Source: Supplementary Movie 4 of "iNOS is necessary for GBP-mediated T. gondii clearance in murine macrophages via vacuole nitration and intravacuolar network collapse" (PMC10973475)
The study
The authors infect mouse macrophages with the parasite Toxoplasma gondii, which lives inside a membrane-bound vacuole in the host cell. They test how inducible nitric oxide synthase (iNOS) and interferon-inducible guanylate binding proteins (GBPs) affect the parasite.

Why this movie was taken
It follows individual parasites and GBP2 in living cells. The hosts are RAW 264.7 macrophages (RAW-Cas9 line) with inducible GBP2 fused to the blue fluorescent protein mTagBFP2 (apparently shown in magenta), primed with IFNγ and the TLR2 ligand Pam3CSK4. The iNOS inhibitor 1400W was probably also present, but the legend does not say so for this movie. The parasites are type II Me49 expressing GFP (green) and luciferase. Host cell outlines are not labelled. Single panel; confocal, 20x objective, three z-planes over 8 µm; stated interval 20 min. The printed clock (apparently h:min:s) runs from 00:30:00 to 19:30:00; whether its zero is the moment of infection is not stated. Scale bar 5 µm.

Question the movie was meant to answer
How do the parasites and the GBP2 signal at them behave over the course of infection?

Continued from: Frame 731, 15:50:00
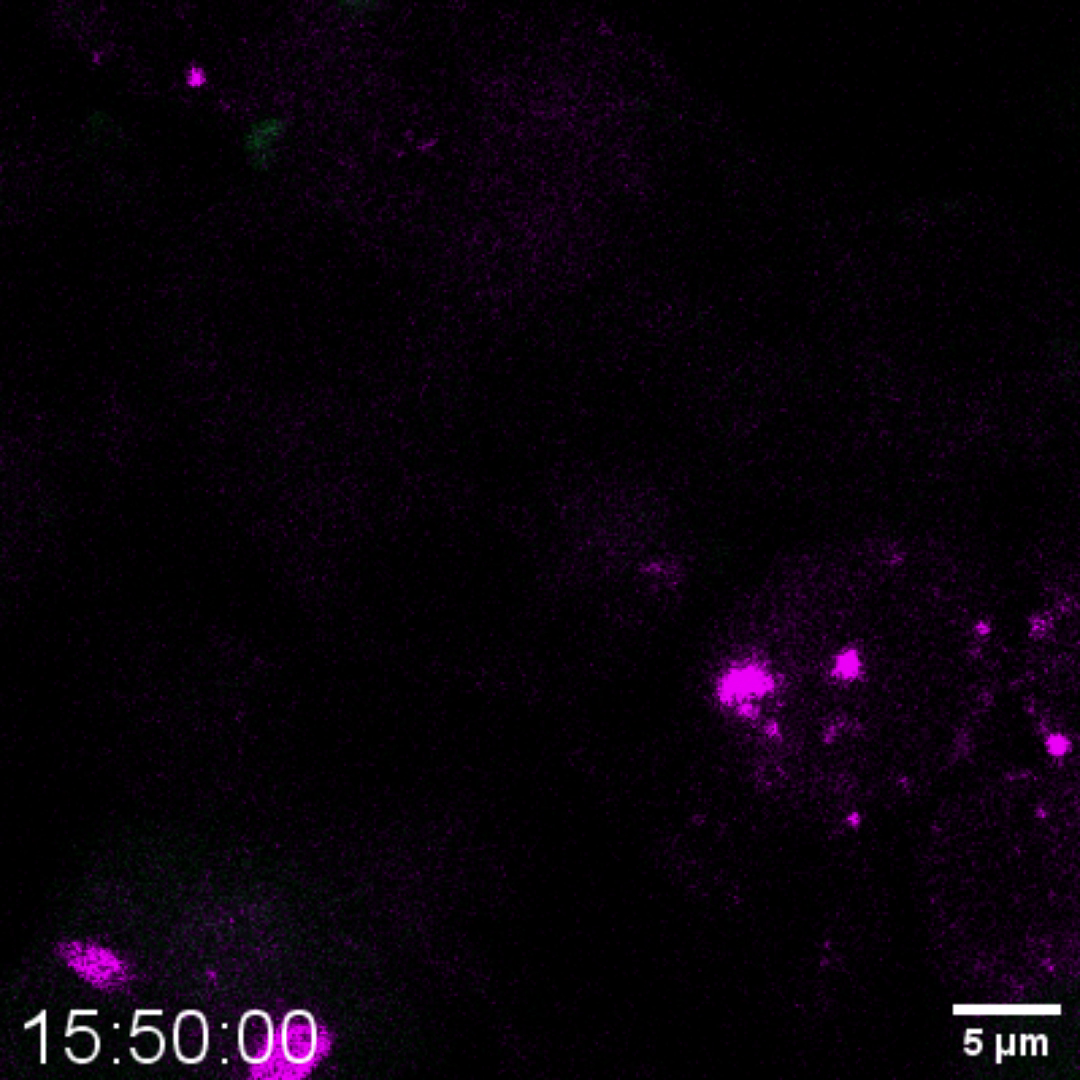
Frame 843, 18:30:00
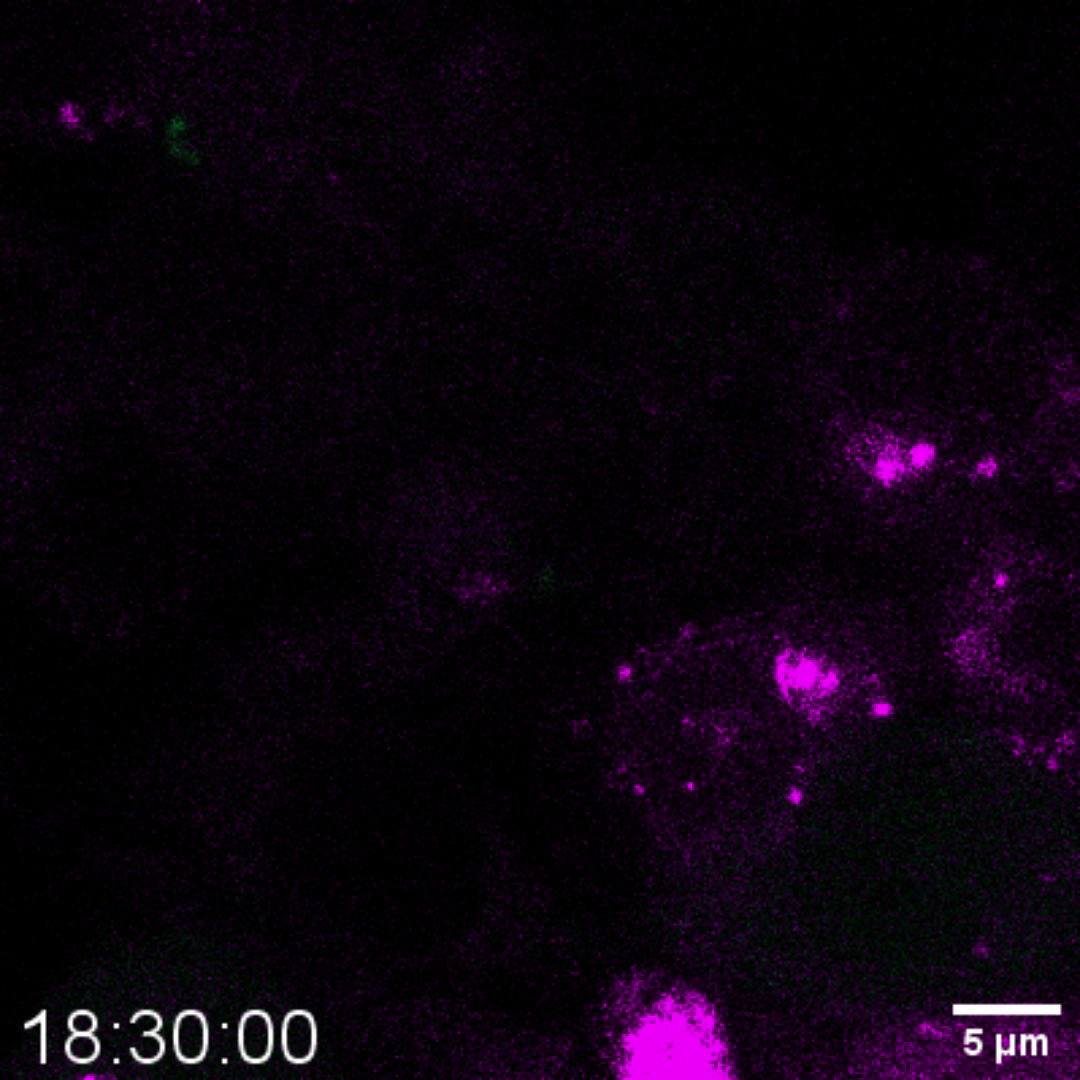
Macrophages still carry dense GBP2 bodies, but no intact-looking GFP-filled parasite returns, so the fate of the infection here cannot be read directly. The spindle-shaped lower-left GBP2 body, about 4 to 5 µm long, keeps its tapered form from 16:10 through 17:10; by 17:30 only a cut-off GBP2 body is left at the field edge. A stable shape over about an hour suits a GBP2-filled, GFP-negative parasite, though the rounder body of the earlier hours is no longer in view and the two need not be the same. A larger, fuzzy body, at least 5 µm across, enters below from 17:30; it could be a similar target, a swollen vacuole or an aggregate.

A faint GFP haze also fills a cell that has little GBP2 and no dense GBP2 body in view, again favouring autofluorescence over leakage from GBP2-targeted parasites.

The clump-bearing macrophage moves its main clump about 20 µm by 17:30; by 18:30 two small clumps with a diffuse patch lie there, again suggesting mobile aggregates or membrane fragments. The GFP remnant sharpens into grains by 16:30, then dims by 18:30, most likely through focus, so its degradation is slow or incomplete.

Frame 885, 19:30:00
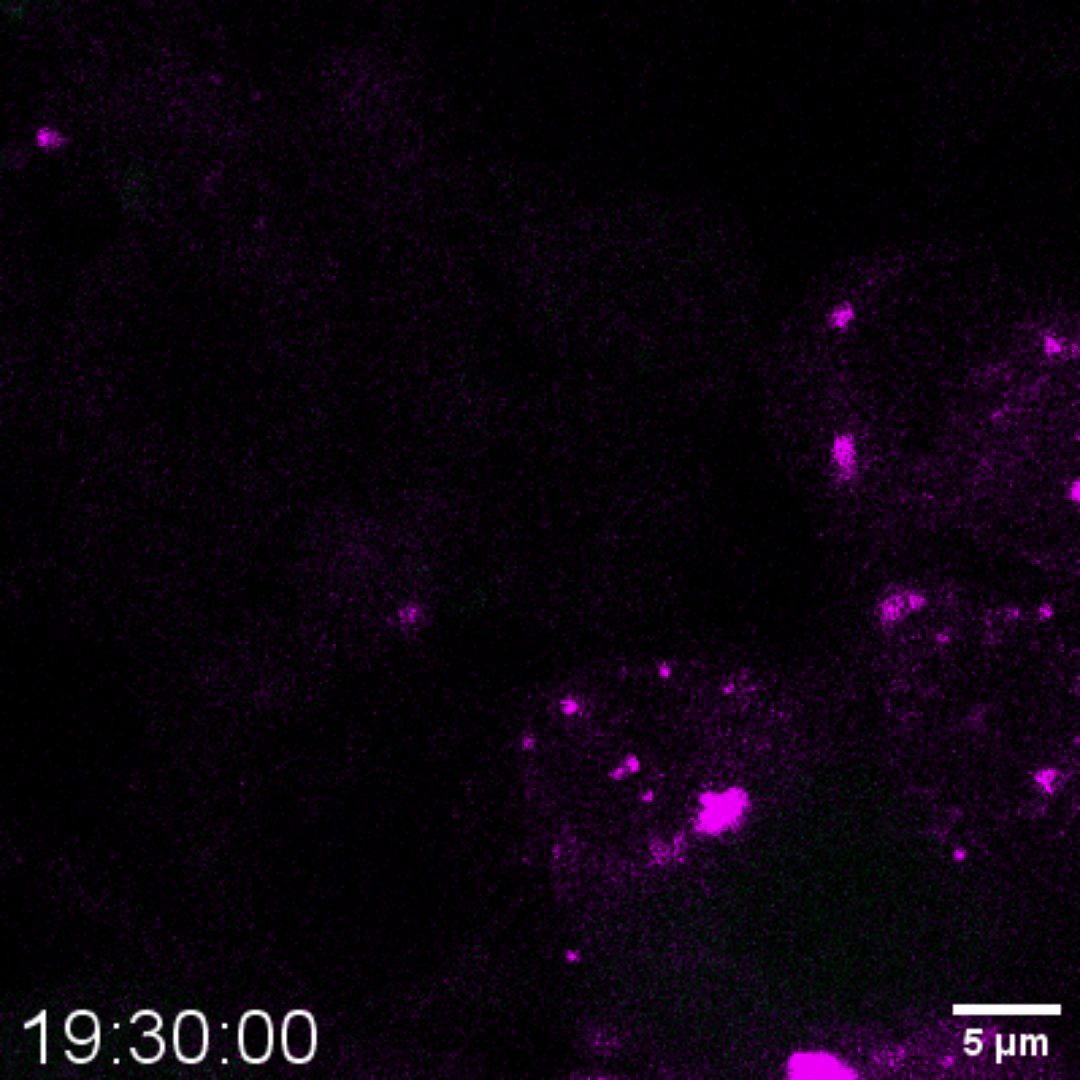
The macrophages keep remodelling their GBP2 clumps, and the movie ends with no intact-looking GFP-filled parasite in view. In the upper-right cell, the touching pair becomes a chain of three by 18:50, then two clumps about 4 µm apart at 19:10 and 6 µm apart at 19:30, both dimmer. Independent movement favours aggregates or membrane fragments over one coated vacuole; focus change or dispersal could explain the dimming. In the cell below, the main clump shifts about 7 µm and compacts by 18:50, then barely moves, so motion and compaction are intermittent. The large fuzzy body slips out at the lower edge; the dense one there at 19:30 may be different, leaving its identity unresolved.

The GFP remnant has almost faded, by focus or digestion. A dim GBP2 patch with one punctum, traceable from beside the parasite that vanished at 10:10, is still present, so that parasite's host probably stayed when it left. Overall, one parasite kept its GFP through partial GBP2 coating, shedding and renewed contact, so coating was not promptly lethal. The movie resolves neither its division nor its final fate, and no killing was directly seen.

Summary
IFNγ-primed macrophages defend themselves by loading GBPs onto vacuoles containing Toxoplasma; in other work, this can rupture the vacuole and expose the parasite (PMC4786432). At 00:30 the field held four single, GFP-filled tachyzoites and mostly diffuse or punctate GBP2. From 00:50 the macrophage concentrated GBP2 at one parasite group, and by 02:10 a dense cap lay against one side of a bright parasite while its in-view neighbours stayed uncoated. The parasite's GFP nearly vanished at 03:50 but returned by 04:30, probably a focus change rather than lysis. The cap broke up from 04:10; clumps then lay mostly beside the parasite, but GBP2 overlapped it again from 06:30 to 07:10. The presumed same parasite kept its GFP until 09:50 and was gone by 10:10, while a GBP2 patch beside it, probably its host, stayed to the end. An uncoated parasite was apparently replaced by a GFP remnant between 02:30 and 02:50, which persisted for hours; another disappeared by 12:50. Dense, GFP-negative GBP2 bodies elsewhere may be dead targets, but no killing was directly seen. By 19:30 no intact-looking GFP-filled parasite remained in view.

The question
The movie answers partly. GBP2 behaved selectively and reversibly: it formed an incomplete cap on one parasite (02:10 to 03:10), broke into clumps that mostly separated from it (04:10 to 05:50), then overlapped it again for about 40 minutes. The parasite apparently survived for over five hours after shedding began, so GBP2 contact was not promptly lethal. The authors label later events "Divide" and "Move out of FOV". A notch and two GFP lobes at 07:30 fit budding, but frames to 09:50 do not resolve two daughters, and absence at 10:10 fits departure but does not reveal fate. Identity is uncertain across 20-minute gaps and close contacts. One movie without a comparison cannot establish the role of iNOS.

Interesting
First, GBP2 stayed on one side of its target as a cap. In companion movies of the same study, a killed parasite and one labelled as dividing were each nearly enclosed by GBP2, so a closed coat alone does not set the outcome. Here loading may start at a local vacuole patch, or GBP2 may collect on ruptured membrane. I am fairly sure of the asymmetry, unsure of its cause. Faster, finer z-stacks with a vacuole-membrane marker and galectin-8 would test this.

Second, shed clumps travelled with the parasite, probably in one host, and touched or overlapped it again at 06:30. The parasite may have left its vacuole, or pinched off coated membrane that stayed close enough to re-contact it. Confidence is moderate; labelling host membrane, the vacuole and parasite plasma membrane, with correlative electron microscopy, could distinguish these.

Third, filled, GFP-negative GBP2 bodies appeared at the upper right edge (03:50 to 05:50), where GBP2 had overlapped a dim GFP body at 03:10, and at lower left (13:50 to 17:10), where at least two changed between round and spindle-shaped views. The companion movie's killed parasite turned into a body of this kind as its GFP vanished, and other work finds GBP2 inside non-viable parasites (PMC4786432). Large GBP2 clumps also occur in cells without visible parasites, so aggregates remain possible. Confidence is low to moderate; parasite-surface and DNA staining, plus uninfected primed controls, would decide.

